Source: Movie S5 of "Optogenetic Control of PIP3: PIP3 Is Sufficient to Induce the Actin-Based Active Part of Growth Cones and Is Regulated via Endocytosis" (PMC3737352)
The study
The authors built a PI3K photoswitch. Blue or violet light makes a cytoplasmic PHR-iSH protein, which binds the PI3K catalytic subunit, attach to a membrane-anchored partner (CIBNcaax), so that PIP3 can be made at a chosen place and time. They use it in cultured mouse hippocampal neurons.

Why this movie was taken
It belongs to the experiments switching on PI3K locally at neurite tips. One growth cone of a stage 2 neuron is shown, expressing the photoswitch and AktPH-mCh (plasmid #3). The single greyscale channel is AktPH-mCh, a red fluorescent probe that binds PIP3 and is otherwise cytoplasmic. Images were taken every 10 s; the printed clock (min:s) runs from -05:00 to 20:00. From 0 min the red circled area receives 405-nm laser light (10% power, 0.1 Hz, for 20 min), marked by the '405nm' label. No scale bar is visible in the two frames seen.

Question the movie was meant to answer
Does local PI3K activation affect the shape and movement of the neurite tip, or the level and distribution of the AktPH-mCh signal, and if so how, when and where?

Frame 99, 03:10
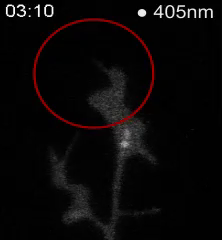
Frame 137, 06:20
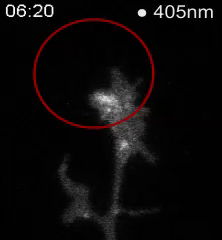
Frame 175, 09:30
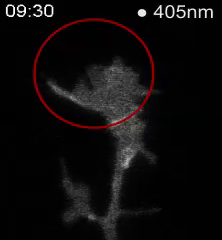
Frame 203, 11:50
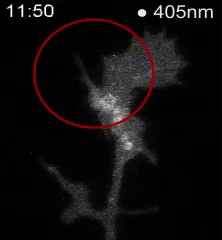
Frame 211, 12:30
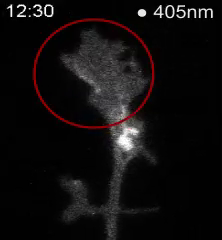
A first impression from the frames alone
Probe is strongest behind the lit zone, not at the lit leading margin. Early on, the proximal unlit half brightens at least as much as the lit half (foci at 02:00, 02:50 and 03:10). By 12:30-12:50 the neck holds some of the most intense AktPH-mCh signal in the movie, while the flat lit sheets have no bright rim. If light sets where PIP3 is made, the peak would be expected inside the target. Possible causes are rearward flow of PIP3-rich membrane, spread of activated PHR-iSH, stray light, lower phosphatase activity in the neck, or endocytic structures. The displacement is seen. Its cause is unknown.

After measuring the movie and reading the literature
Signalling lipid probe collects at growth-cone base
In one nerve-cell tip whose outer part was lit to make the lipid PIP3, the brightest PIP3-probe signal mostly sat in blobs just behind the light, a pattern the authors already report and explain as lipid-rich membrane being swallowed and carried backwards.

The observation holds in one growth cone. PI3K is switched on inside a circle over the outer part of the cone, yet the brightest point lies outside it in 83 of 121 lit-period images, 81 of them in the neck. The neck's lead is clear at 2-3.3 min (1.39-fold against 1.11) and around 12:24-13:00 (2.80 against 1.84). Lit sheets have no bright rim.

Several measurements limit it. The neck was already slightly brighter and held rearward-drifting foci before light. Lit foci exceed the neck at 5-7 and 10-12 min, and the lit part gains more total signal as it spreads. The brightest lit pixels rise before those in the neck, although the means rise in the other order. In Movie S4 the first targeted cone never peaks outside the circle in 20 sampled frames. What repeats there is a peak at the base of the cone, not a peak outside the light. In the second cone, read by eye, it is also at the base.

So the signal follows cone anatomy rather than the light border. The best reading is that PIP3-rich membrane is internalised in the lit part, moves rearward and gathers in the central domain. Seen here: rearward tracks, a ring-shaped body at the lit base at 12:10, and the neck's peak at 12:40. Of four lit-born tracks, one clearly crosses the border, one probably does, and two fade there. Untested here: endocytosis itself, the light profile, switch position and local volume. Early on, a rise just outside the circle that fades with distance fits spread of active switch or lipid, or light blur; slow release of the switch makes spread plausible (Fig. 1E). The sibling cone stays near baseline, which argues against broad stray light.

The source paper reports the main result. Its text gives a 3.66-fold rise in the central domain against 2.05 in the periphery (n = 11), retrograde vesicles and possible macropinocytosis, citing this movie. Figure 8C shows this cell at 11:20, 12:10 and 12:40, and 8D its kymograph. Endocytosis inhibitors narrow the difference. PMC3337222, also opened, describes the same retrieval route with dyes. The first reader's list included endocytic structures and rearward flow, so it is partly right; 'cause unknown' overstates the gap. All that is left is early neck brightening without a visible arrival, in one cell, with simple alternatives.

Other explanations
1. Short-range spread of active PHR-iSH/CIBNcaax or PIP3, or light blur at the edge. For: diffuse early rise at 2-3 min of 1.17-1.23 inside, 1.54-1.55 within 4-20 px outside, then 1.26, 1.07, 0.91, 0.84 further out; after one scan the switch takes minutes to release (Fig. 1E), long enough to diffuse; S7 shows a lit structure carrying PHR-iSH out of the target. Against as sole cause: punctate, moving, ring-shaped signal. About 50% as early contributor, 12% as main cause.
2. Wide stray light. Against: sibling cone 0.93-1.08 and shaft 0.92-1.05 for 7 min; sibling rises only after 13.7 min. About 3%.
3. Thickness/volume. For: single channel, neck brighter before light, thin sheets look dim. Against: moving puncta; 2.8-fold rise with a 1.5-fold footprint. About 30% as contributor, 7% as main cause.
4. Lower phosphatase activity in the neck. Untested. About 2%.
5. Saturation, display or circle overlay. Circle pixels were excluded from the peak search; saturation minor; foci persist across images. About 1%.

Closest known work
PMC3737352 (opened; source): nearest. Same cell, same times, same rearward displacement, with n = 11 and inhibitors; it divides by C/P domain rather than lit/unlit. Left as new: only the early neck brightening without a visible arrival, in one cell.
PMC3337222 (opened): growth-cone endocytic vesicles and tubules form at ridges, margins and filopodium bases; peripheral ones move rearward to the central domain and fuse within 1-2 min; vacuoles with a lumen sit centrally, mostly stationary. Same route; no PIP3 probe or light-driven PI3K.
PMC5813501 (abstract only): PIP3 patches at macropinocytic cups; not neurons.
PMC9254409 (abstract only): PIP3 kept in dendritic spines and out of shafts.

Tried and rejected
Lag correlation of lit and neck bright signal: weak peaks (0.24-0.33 at several lags), inconclusive. Lit area vs lit bright signal: -0.41 at zero lag, one cell, few cycles, not used. Numeric S4: colour-rank peak finding gave 0 of 20 outside for cone 1 during light and 5 of 10 after the light moved, though the peak's exact place varies. For cone 2 it locked on to the '405nm' dot at a fixed pixel and is invalid, so cone 2 was read by eye: peak at the base, inside the circle at 36-39 min and at its border in the last frame. 'Neck always brightest' rejected: 83 of 121.

